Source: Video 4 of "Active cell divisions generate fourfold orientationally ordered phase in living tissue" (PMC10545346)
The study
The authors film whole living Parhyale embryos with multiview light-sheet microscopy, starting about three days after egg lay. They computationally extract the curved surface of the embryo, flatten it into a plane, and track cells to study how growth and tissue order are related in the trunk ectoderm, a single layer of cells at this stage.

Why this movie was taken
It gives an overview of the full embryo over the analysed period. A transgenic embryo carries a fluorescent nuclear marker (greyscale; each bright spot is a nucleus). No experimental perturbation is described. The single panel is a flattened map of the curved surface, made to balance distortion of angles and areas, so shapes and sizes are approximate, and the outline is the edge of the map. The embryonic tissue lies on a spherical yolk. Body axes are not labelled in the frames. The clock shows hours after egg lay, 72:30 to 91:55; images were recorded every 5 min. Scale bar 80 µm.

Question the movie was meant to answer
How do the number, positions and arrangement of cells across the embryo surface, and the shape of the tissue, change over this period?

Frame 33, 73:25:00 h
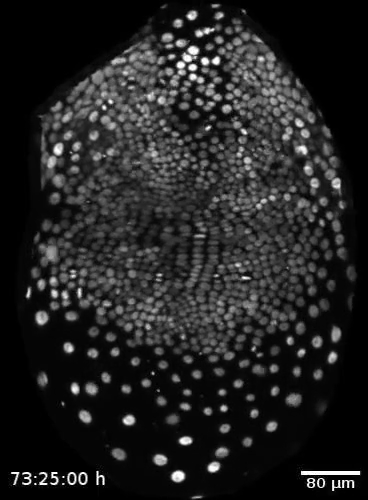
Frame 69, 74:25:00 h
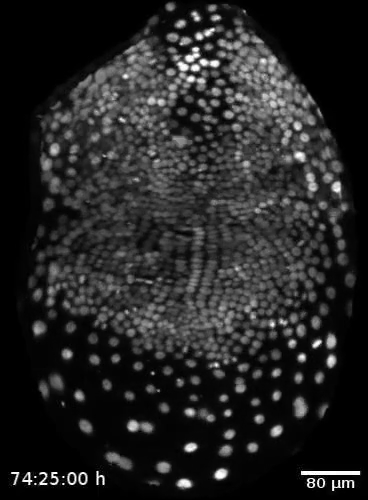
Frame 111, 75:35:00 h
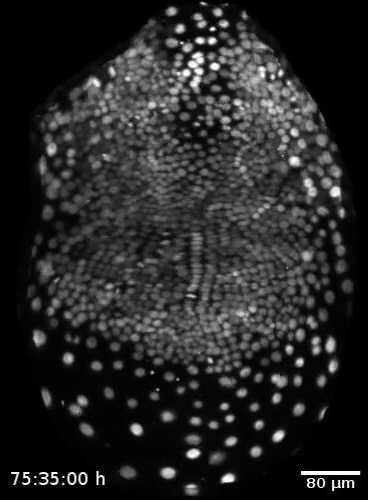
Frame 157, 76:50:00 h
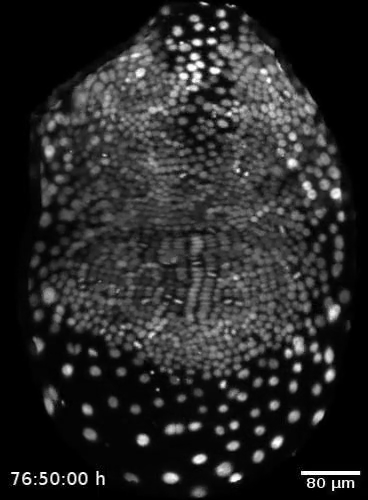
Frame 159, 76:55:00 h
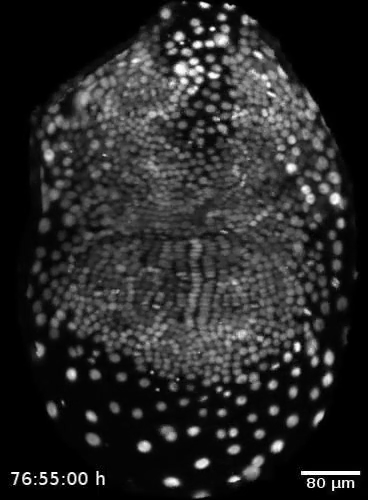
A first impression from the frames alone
Large nuclei roam in bursts between yolk and trunk without disturbing the files. Seen: large diffuse nuclei overlap the lattice, move tens of micrometres in 10 min, reverse, brighten and fade while files stay straight. One probably moves from the margin into the ladder by 84:45. Inference: individual migratory cells at another depth, perhaps vitellophages or early blood-like cells. The background does not mention them.

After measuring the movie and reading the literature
Large roaming nuclei cross beneath or above cell grid
In one living crustacean embryo, four large bright nuclei were seen to travel tens of micrometres within minutes across or into the trunk, and the three that could be tested lay at a different depth from the neat surface grid of cells.

Tests that could not be run come first: radial sections at a roamer, cell markers, a second embryo, a depth test of E, and a sensitivity control for grid disturbance. Side, cell type and generality are therefore open.

The observation itself holds. In this one embryo four nuclei, larger and brighter than those of the trunk grid, travel across or into it. B enters left of the midline at 79:55, crosses, and fades on the right by 80:35: 68 µm net, largest step about 30 µm in five minutes. C approaches the midline and turns back. D passes through a patch of dividing cells. E moves along the left margin and enters the grid at 84:35-84:45, roughly 118 µm in 25 min by eye. B-D measure 13-14.5 µm across at half height against 10.2 µm for grid nuclei, and are about twice as bright. A fifth, persistent nucleus moves slowly, reversal is clear in one of four, and entry from the margin in one of four. Playback repeats were removed first.

Depth could be tested for B-D. Video 3 maps the same embryo at the same times, mirror-reversed, in the ectodermal plane. After registration, contrast at their positions falls from 3.40, 2.87 and 2.78 to 0.87, 0.91 and 1.03, where random positions give 1.00. Small bright figures survive the same mapping (2.68 and 2.42), so absence is not a general registration failure. B is the clean case; C and D tracks contain wrong positions and their registration is weaker, though the paired images agree. The three are thus not in the ectodermal map. Grid cells at those positions shift 0.23 µm per five minutes relative to surroundings, against 0.25 elsewhere: no disturbance was detected, though a small push could be missed.

The inner side is inferred. One published section shows nuclei below the surface layer and at the yolk face, and none comparable outside, but it is not matched to a roamer. Substitution of one static nucleus for another is unlikely for B, less firmly excluded for E. Flattening makes distances approximate.

Cell type is untested. Solitary, fast, sometimes reversing motion would fit early blood-like or migratory mesodermal cells; yolk-associated cells are a fair rival. Clear trunk roamers start near 79:30; earlier bright nuclei lie mainly at the margin.

The parts of the source paper that were read do not mention these cells, but Figs 2-5 and most supplementary figures were not opened as images. The nearest paper opened, on Parhyale limb lineage, had no match for blood or yolk-cell terms. Migrating blood cells beneath epidermis are familiar in arthropods (general knowledge), so this is a single-embryo case of a known kind. Radial sections, the second nuclear-marker embryo and cell markers would settle it.

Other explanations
1. Different static nuclei entering and leaving the shell: against, B makes successive displacements as one object with no fixed partner left behind. For, 5-min sampling cannot prove identity at the largest steps (30 µm for B, about 45 µm for E), and fading probably is depth change. About 5%, higher for E alone.
2. Ectodermal cells such as mitoses: against, 3 of 3 tested are absent from the ectoderm map while small bright figures persist. About 1%; E untested.
3. Stitching, registration or playback artefact: against, the neighbouring grid does not jump and repeats were removed. About 1%.
4. Cells outside the ectoderm, under the egg membrane: not excluded, since Video 3 shows a different depth but not its direction. About 15%.
5. Extraembryonic surface cells: against for B-D, absent from the surface map within the trunk. E's marginal phase and other bright marginal nuclei could be these.

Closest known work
Nearest paper opened: PMC5929908 (word search), multi-view light-sheet lineage of Parhyale limbs. Same: organism and imaging type. Differs: follows limb lineage; no match for vitellophage, hemocyte or blood. It was not read in full.
PMC10545346 (opened): source of the movie; same embryo, analysis confined to the ectoderm.
Not opened: PMC3572164 (early germ-layer allocation in Parhyale); PMC8222279 (crayfish haemocyte lineage).
General knowledge, not tested: migrating haemocytes under the epidermis in Drosophila and vitellophages in arthropods are well known. What is left as possibly new is only the timing and motion of a few such nuclei in one Parhyale embryo. Six searches found no description; older literature outside the open collection was not reachable.

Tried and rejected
The general large-blob tracker mixed roamers with blurred grid nuclei; used only for the slow nucleus. In a check the E track failed, the seed called A locked to a slow satellite spot (net 19 µm in 63 positions; its contrast also fell, 2.24 to 1.02), C jumped to neighbours and D was captured by mitoses. A first version of that script crashed. Registration correlation is modest (global 0.29-0.35; patch median 0.56 for B, 0.38 for C, 0.30 for D), so the C and D depth results are weaker than B. The displacement test could miss a small push. One slow persistent nucleus speaks against 'bursts' as a general property.

